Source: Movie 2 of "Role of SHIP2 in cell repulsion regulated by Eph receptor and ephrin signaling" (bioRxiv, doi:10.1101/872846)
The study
The authors use human HEK293 cell lines that stably overexpress either the receptor EphB2 or its membrane-bound partner ephrinB1. They mix the two lines in culture and test what the phosphoinositide phosphatase SHIP2 does in the responses of each cell type to contact, by knocking it down with siRNA in one line, the other, or both.

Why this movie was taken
It is one of a set of high-power movies of sparse mixed cultures, comparing control cells with cells lacking SHIP2 in one line. Here SHIP2 is knocked down in the EphB2 cells only. Green: EphB2 cells with SHIP2 siRNA. Magenta: ephrinB1 cells without knockdown. The colours are whole-cell tracker dyes (CMFDA, green; CMRA, red recoloured magenta), so they show cell identity and shape, not signalling or protein location. Single panel, 21 frames. The methods give one image every 3 min, but no clock is printed, so the total time is not confirmed. No scale bar is printed.

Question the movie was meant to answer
How do the shape, processes and movement of each cell type behave before, during and after contact with the other type?

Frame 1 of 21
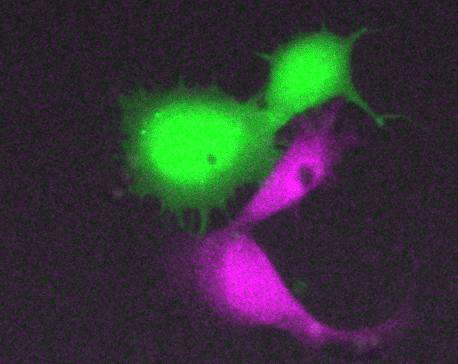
Two EphB2 cells lacking SHIP2 and two unmodified ephrinB1 cells share one small cluster, so contact signalling may already have begun. Both proteins span the membrane, so they bind only where cells touch. From other work, binding clusters EphB2 and activates its kinase (forward signalling), while ephrinB1 signals back into its own cell (reverse signalling). Through Rho-family GTPases, actomyosin and endocytosis of the complexes, this usually collapses protrusions and drives the cells apart, which is how mixed populations sort. SHIP2 converts PI(3,4,5)P3 to PI(3,4)P2, lipids that guide actin assembly and membrane uptake. Its loss in the EphB2 cells therefore tests whether they can still retract, and whether their partners respond normally.

The larger EphB2 cell is well spread, with a thin margin all round bearing short spikes; the longest reach to the edge of the lower ephrinB1 cell. These could be exploring filopodia or retraction fibres, which one frame cannot separate. It adjoins the smaller, more compact EphB2 cell, which has a long forked process. The upper ephrinB1 cell lies along both, ruffled at one end and tapering toward its ephrinB1 neighbour, which has a broad, faint lamella and a long tail pointing away from the EphB2 cells. Its elongation suggests polarised movement, though not yet direction.

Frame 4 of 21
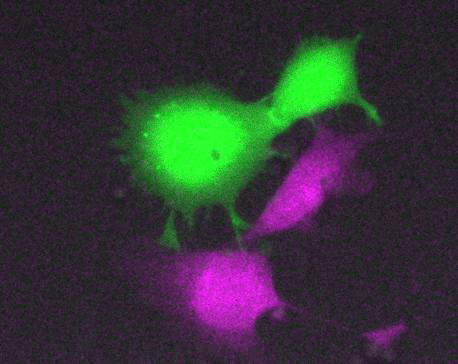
The lower ephrinB1 cell is releasing its rear and its edge nearest the EphB2 cells together. Its tail thins to a thread by the third frame, leaving a stuck distal remnant, while the body rounds and shifts toward its faint lamella, which sets its direction of travel. Probably myosin contraction overcame tail adhesion. Its contact-facing edge withdraws too, fitting repulsion by reverse signalling, though ordinary migration could also explain it. Its neck to the upper ephrinB1 cell narrows to a near break, and that cell moves off the larger EphB2 cell, opening a gap.

The SHIP2-depleted EphB2 cell holds its ground and sends longer processes after the receding partner, two of them thickened or splayed near their tips. Their tips advance, so they are not merely retraction fibres, though the margin drew in beside one of them. The smaller EphB2 cell's forked process loses its distal branch and thickens, so retraction is still possible without much SHIP2. Without the control movie, the persistence cannot be credited to the knockdown.

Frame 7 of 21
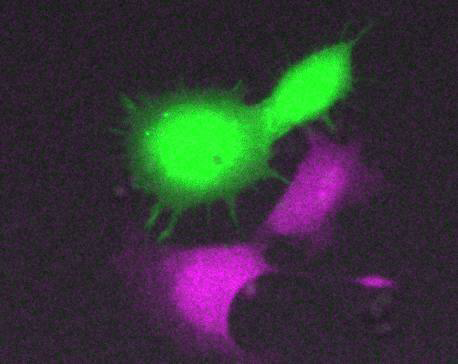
The SHIP2-depleted EphB2 cells now retract locally, but neither withdraws its body from an ephrinB1 neighbour. The larger cell's longest processes lose their splayed or forked tips, thin and pull back from the lower ephrinB1 cell, probably through actin disassembly and contraction, while a new process reaches the flank of the upper ephrinB1 cell. The smaller cell resorbs its forked process, narrows into a spindle and sends thin spikes from its free end. Its flank stays bridged to the near end of the upper ephrinB1 cell throughout, so apparent contact there has lasted since the first frame without either body pulling away. Forward signalling could drive the local losses, but ordinary filopodial turnover could too.

The lower ephrinB1 cell stops withdrawing from the EphB2 side; its rear keeps retreating, bowing into a smooth arc, as when contractile cortex is slung between remaining adhesions. Its tail remnant, which I called stuck, becomes a spindle and swings sideways, so it has largely lost its grip. The upper ephrinB1 cell blunts its taper and broadens, spreading faint lamella on the side away from the EphB2 cells, a polarity that could precede leaving. The two ephrinB1 cells stay close, with a faint bridge between them, so they have not clearly separated.

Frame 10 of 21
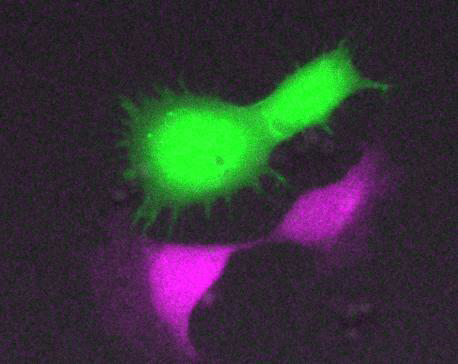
Both ephrinB1 cells are moving away from the EphB2 cells, while the SHIP2-depleted EphB2 cells keep rebuilding processes without following. The upper ephrinB1 cell first withdraws the end nearest the smaller EphB2 cell. The larger cell's process still reaches its flank, then a gap opens as the ephrinB1 cell retreats and the process bends and shortens. This order fits contact repulsion, but the dyes cannot show signalling.

The lower ephrinB1 cell spreads its faint lamella away from its ephrinB1 neighbour as its body follows, drawing their bridge into a thin, taut strand; adhesion probably still resists separation. Its tail remnant was still tethered, then disappeared, probably reeled in, though detachment is possible.

The larger EphB2 cell loses a long process within one frame step while others lengthen, and the smaller replaces its end processes with a knob-tipped one. So without much SHIP2, protrusions still turn over, yet the EphB2 pair stays joined and its bodies barely move.

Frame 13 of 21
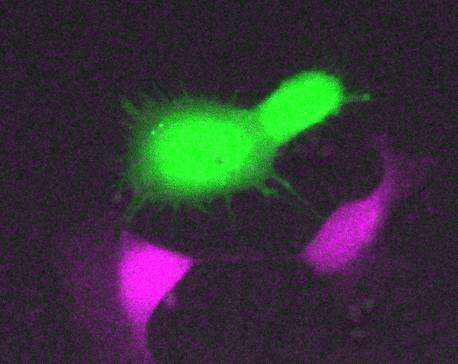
The two ephrinB1 cells keep crawling apart, each led by its faint lamella, and stretch their bridge about fourfold. It survives as a dim thread, probably a membrane tether or retraction fibre, as adhesion at its ends outlasts the cells' pull.

The SHIP2-depleted EphB2 cells now differ. The larger stays put and lengthens two processes toward the departing upper ephrinB1 cell; one then shrinks to a stub, while the other becomes a fine strand reaching that cell's edge. Active growth or being drawn out by an adhering partner could each explain this. On its other flank it shoots one process to the edge of the lower ephrinB1 cell and loses it by the next frame, and its remaining processes there mostly shorten. This is reach followed by local loss, with contact likely but unproven.

The smaller EphB2 cell briefly sends a faint process toward the tip of the upper ephrinB1 cell, then loses most of its end spikes, shortens toward its partner and rounds, keeping one knob-tipped process. Its body also edges toward the space the upper ephrinB1 cell has left, not away from it. The rounding fits contact-triggered contraction, which would mean low SHIP2 does not abolish collapse, but contact is uncertain and early mitotic rounding remains possible.

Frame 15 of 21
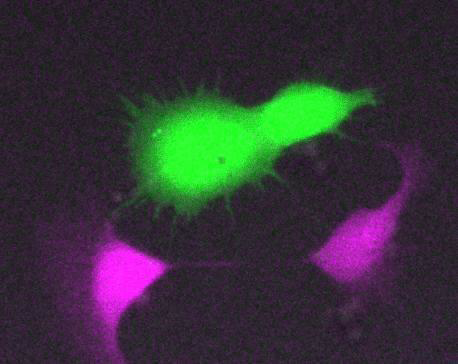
The smaller SHIP2-depleted EphB2 cell is spreading again. Its knob-tipped process becomes a tapered cone, then a broad, splayed tip, as the body flattens into a taper and a thin spike grows toward the end of the upper ephrinB1 cell. This makes the mitotic rounding I suggested less likely: the contraction was transient, and actin-driven protrusion resumed. The whole body also swings about its junction with the larger cell, into the side the upper ephrinB1 cell vacated. A repelled cell would be expected to turn the other way, although tension from its EphB2 partner could be pulling it round.

The larger EphB2 cell loses its strand to the upper ephrinB1 cell within one frame step, then keeps only short spikes there. The strand shortened far more than its partner moved, so it detached and was pulled in, perhaps after contact. The same cell pushes a broader lobe toward the lower ephrinB1 cell and regrows a thin process near that cell's drawn-out corner; contact is unclear.

Both ephrinB1 cells continue outward. The upper one's arm thins and bows, probably under tension. Their bridge is now traceable only partway, but it stays straight instead of recoiling, so it is probably thinned or still anchored to the substrate.

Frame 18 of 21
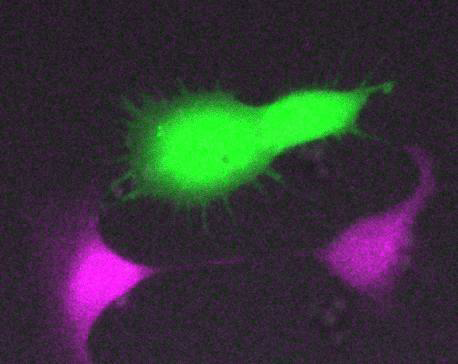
The ephrinB1 cells keep leaving while the SHIP2-depleted EphB2 cells remodel their edges instead of following. The lower ephrinB1 body glides behind its lamella, deepening the arc on its EphB2-facing side, where the corner stays drawn out. The larger EphB2 cell's process thickens and reaches up to this corner, then shortens to a stub with only faint traces left at the ephrinB1 edge. Its nearby lobe also breaks into spikes and flattens. This fits contact-triggered collapse confined to protrusions, but ordinary turnover remains possible.

The smaller EphB2 cell elongates away from its partner. Its splayed tip narrows, shoots out a long thin process, then shortens to a knob. A second strand fades out just short of the upper ephrinB1 cell's arm, which has lost its broad end and become a hooked, probably trailing process.

The ephrinB1 bridge is again faintly traceable to the upper cell and tilts with its ends, so it is more likely a thin, intact tether than the broken or substrate-anchored strand I considered earlier.

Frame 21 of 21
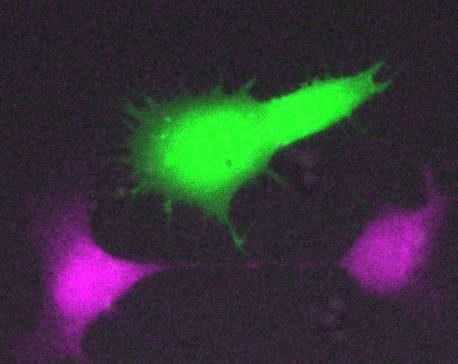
The system ends with the ephrinB1 cells dispersing while the SHIP2-depleted EphB2 pair stays joined and keeps probing. The larger EphB2 cell gathers its separate spikes facing the ephrinB1 bridge into a cone, then a tapered lobe tipped by a long, knobbed process that stops short of the bridge. Low SHIP2 therefore still permits local actin-driven protrusion. Its process toward the lower ephrinB1 cell regrows to the corner, then is lost as the corner softens and draws back. This reach-and-loss has now recurred there, which fits contact-triggered collapse; but the smaller cell's free end replaces its processes as fast with no ephrinB1 cell near, so repetition alone cannot separate collapse from turnover.

The smaller EphB2 cell lengthens by about a quarter, straightens into a spindle and forks its leading tip, while its strand toward the upper ephrinB1 cell regrows briefly, then shrinks.

The upper ephrinB1 cell reels in its hooked process as its body moves out, supporting a trailing tail. The tether stays straight and traceable, so it is probably intact. In the control movie an EphB2 cell with normal SHIP2 loses the process it sent toward an ephrinB1 cell and draws its body back within about five frames. No such retreat happened here, which fits weakened forward repulsion. Staying joined is weaker evidence, because control EphB2 neighbours also stay together.

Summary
EphB2 and ephrinB1 bind where cells touch and, in other work, signal into both cells to collapse protrusions and drive repulsion. Times assume 3 min per frame. At 0 min the two SHIP2-depleted EphB2 cells and two unmodified ephrinB1 cells were already clustered. By 9–18 min the lower ephrinB1 cell had released its tail and drawn back from the EphB2 side, while the upper one had moved off the larger EphB2 cell but stayed bridged to the smaller one. From about 18–21 min both ephrinB1 cells crawled outward behind faint lamellae, stretching the bridge between them into a thin tether still traceable at 60 min. Their bodies moved more than one width of the larger EphB2 cell. That cell shifted about a tenth of its width, kept its spread margin and repeatedly extended and lost processes. The smaller EphB2 cell stayed joined to it, swung toward the space the upper ephrinB1 cell left, contracted by 36 min, spread again by 42 min and ended as a forked spindle. Low SHIP2 therefore did not stop protrusion or local retraction, but neither EphB2 body retreated from the ephrinB1 cells.

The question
The movie answers this partly. It shows nothing before contact, because the cells are already clustered in frame 1. During and after apparent contact, the ephrinB1 cells polarise, trail thin rear processes and leave (frames 4–21). The EphB2 cells do not retreat as whole cells: the larger holds its place, and the smaller turns into the vacated side (frames 10–15) without catching its partner. Both lose and rebuild processes (frames 7, 13, 15 and 21). The larger cell's strand reaches the upper ephrinB1 cell in frame 13 and is gone by frame 15, which suggests local collapse after contact, but the dyes show neither membrane contact nor signalling. In the control movie an EphB2 cell loses its process toward an ephrinB1 cell and draws its body back within about five frames, so the missing retreat here fits weakened forward repulsion. The pair staying joined is less telling: control EphB2 neighbours also stay together, and in earlier mixed cultures of these lines contacts between EphB2 cells lasted 72 min on average, against 25 min with ephrinB1 cells (PMC5550979). One cluster and one control movie cannot establish the effect of SHIP2, nor exclude ordinary migration by the ephrinB1 cells.

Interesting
The ephrinB1 cells stay linked while moving apart, and their tether lengthens roughly 1.7-fold from frame 13 to 21 without visible sagging. It could be a retraction fibre, a membrane nanotube or a leftover cytokinetic bridge. I am fairly confident that it persists, although its far half was too faint to follow in frames 14–16, but not of its identity. Actin, tubulin and midbody markers would distinguish these, and laser cutting would test tension.

The larger EphB2 cell repeatedly reached toward the lower ephrinB1 cell and lost the process (frames 12–13, 15–18 and 19–20). Collapse may be confined to single protrusions without spreading to the cell body. Large edge changes were commoner on its side facing the ephrinB1 cells than on its free side, but processes there were also longer, so my confidence is low. A PI(3,4,5)P3 or Rho reporter, filmed faster alongside control and SHIP2-rescued cells, could test this.

The smaller EphB2 cell contracted and then re-spread while swinging toward the ephrinB1 side (frames 10–21). It may be recovering from forward signalling, although spontaneous contraction or a pull from its EphB2 partner is possible. The shape change and swing are clear; their cause is uncertain. Touching cells with ephrinB1-coated beads, with and without EphB2 kinase inhibition, would test whether contact triggers the contraction.

